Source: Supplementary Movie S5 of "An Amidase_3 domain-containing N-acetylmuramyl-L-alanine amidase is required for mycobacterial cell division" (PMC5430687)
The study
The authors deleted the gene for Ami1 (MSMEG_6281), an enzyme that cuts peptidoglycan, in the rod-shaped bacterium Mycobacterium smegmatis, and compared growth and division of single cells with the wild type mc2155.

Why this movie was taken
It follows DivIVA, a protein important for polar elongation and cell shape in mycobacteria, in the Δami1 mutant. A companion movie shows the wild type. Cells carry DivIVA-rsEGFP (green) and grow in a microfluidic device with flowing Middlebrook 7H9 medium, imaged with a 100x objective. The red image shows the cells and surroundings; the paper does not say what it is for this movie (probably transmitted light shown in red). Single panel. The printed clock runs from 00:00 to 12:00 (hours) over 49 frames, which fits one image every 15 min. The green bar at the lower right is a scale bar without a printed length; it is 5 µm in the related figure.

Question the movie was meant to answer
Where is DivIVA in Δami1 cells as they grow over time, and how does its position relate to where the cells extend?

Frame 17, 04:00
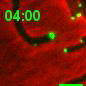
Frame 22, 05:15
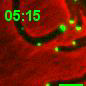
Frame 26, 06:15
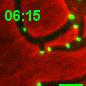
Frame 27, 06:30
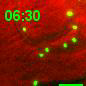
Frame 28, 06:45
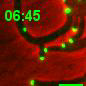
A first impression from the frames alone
DivIVA sites appear at nearly regular intervals of about one cell length along the branching rod. Seen: the first side site appears about 4 µm behind the tip at 03:45, the second lies about 5 µm behind the first, and a third, band-like site on the rear arm from about 07:30 lies about 5 µm behind the second (taking the bar as 5 µm). The notes do not report this spacing. Inference: the sites may mark successive division positions in an undivided chain, with two becoming branches instead of separating. This would favour a failed-septum origin over random side-wall nucleation, but three intervals in one cell are few.

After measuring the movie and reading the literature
Evenly spaced DivIVA spots, but misjudged scale
In one branching mutant bacterium, three new spots of the growth-pole protein DivIVA leave two nearly equal gaps, but the gaps are shorter than a normal cell, the one comparable mutant cell has unequal gaps, and whether the spots mark failed division sites cannot be told from the movie.

The test that would settle where these sites come from, a wall or FtsZ label in the same cell, cannot be run here, and equal spacing failed in the one other cell that could be measured.

Mycobacteria grow at their poles, and DivIVA marks where a pole is or will be. In this one Δami1 cell, DivIVA spots appear on an undivided rod and two become branches. The first reader noted nearly equal gaps of 'about one cell length' and suggested failed divisions.

The three spots are real: first seen at 03:45, 04:30 and 07:15, above their earlier background. The two fixed gaps average 4.87 and 4.83 nominal units, though single frames differ by up to 10%. Tip to site 1 is no fixed gap: it nearly doubles.

The length is doubtful. Fig. 3 gives the bar as 5 µm, the movie legend 2 µm. With 5 µm the rods would be twice as wide as in the other movies. Rod and spot widths suggest values between, so the gap is about 2-3.5 µm. Independent of the bar, it is 3.4 rod widths, against 5.5-6.6 for the halves of one dividing wild-type cell. It is not a normal cell length.

In S4 the two gaps differ 1.5- to 1.7-fold. Two equal gaps arise by chance in 1.5-5% of random placements, and in 4-14% with a moderate minimum distance. The clock hides part of the rod, and a possible fourth spot is farther away.

Origin is open. For side-wall placement, the authors' reading of this cell: sites 1 and 2 lie off-axis on opposite sides, and the base of branch 1 is free of DivIVA from 05:45 to 08:45, unlike S4, where a spot stays at the septum. Against it: sites 1 and 2 are briefly longer across the rod near onset; the gap lies within the septal S4 range; and the paper's septal and polar counts, 165 and 61, already make up all 226 branched cells, leaving no count for the side-wall class. Site 3 is band-like in some frames but drifts off-axis. I put non-septal at about 0.5 and septal at 0.4.

Septal branching is known from the source and from RipA loss, 203 of 223 branches. What is left is an unreported spacing in one cell and a late streak at one branch base, of untested nature. I score it low.

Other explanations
1. Failed-septum chain (first reader). For: 165 of 226 branched cells in the source; 91% (203/223) of branches next to septa after RipA depletion; chains of 3-8 cells in 2-16 µm; the S5 gap falls in the S4 range; 3 FtsZ ring gaps paired by eye in S7 are about 2.8, 3.1 and 4.2 µm, or 3.7-5.3 rod widths (from a check coordinates), just above the S5 value of 3.4; brief cross-rod elongation of sites 1 and 2 at onset. Against: both foci off-axis, no retained base focus at branch 1. An old septum without DivIVA cannot be excluded. About 0.4. Equal spacing itself does not favour it: the cell with clearly septal sites (S4) is the unequal one.
2. Streptomyces-like splitting of the tip focus. For: bright tip, site 1 the nearest. Against: site 1 appears about 19 px behind with no intermediate spot, and later sites lie farther back; tip saturation limits the test. About 0.05.
3. Artefact (overlap, focus, codec). Sites 1 and 2 persist and grow branches; site 3 is seen for 7 frames beside the clock. About 0.05, mainly for site 3.

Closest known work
PMC5430687 (source, opened): the same cell, sites and branches, with both septal and non-septal origins described; spacing not given.
PMC2262848 (opened at passages), the nearest other paper: RipA-depleted M. smegmatis forms branched chains with periodic septa, and 91% of branches start next to septa. The same idea as the proposed inference, with a membrane stain; different enzyme, and the passages read show no DivIVA time-lapse.
PMC3297577 (opened at passages): Streptomyces branch spacing measured and modelled with tip-focus splitting; notes that tip distance changes while branch spacing is fixed. Different organism; splitting not seen here.
PMC3438161 (abstract only): septum placement in M. smegmatis.
Left as new: two gap lengths in one cell, and a possible late DivIVA streak at one branch base.

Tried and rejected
Counting tip-site 1 as a fixed gap (it grows). Trusting the 5 µm bar (a check and rod widths); spot widths point to an intermediate scale, so 2 µm is not proved either. Regularity from two gaps (weak). Equal spacing in S4 (unequal). My first statement that site 1 is never elongated across the rod was wrong at frame 16 and is withdrawn; so is calling site 3 a band without reserve. Not done: spacing in further Δami1 cells, the base of branch 2, a numerical off-axis measure in S4, automated FtsZ spacing.

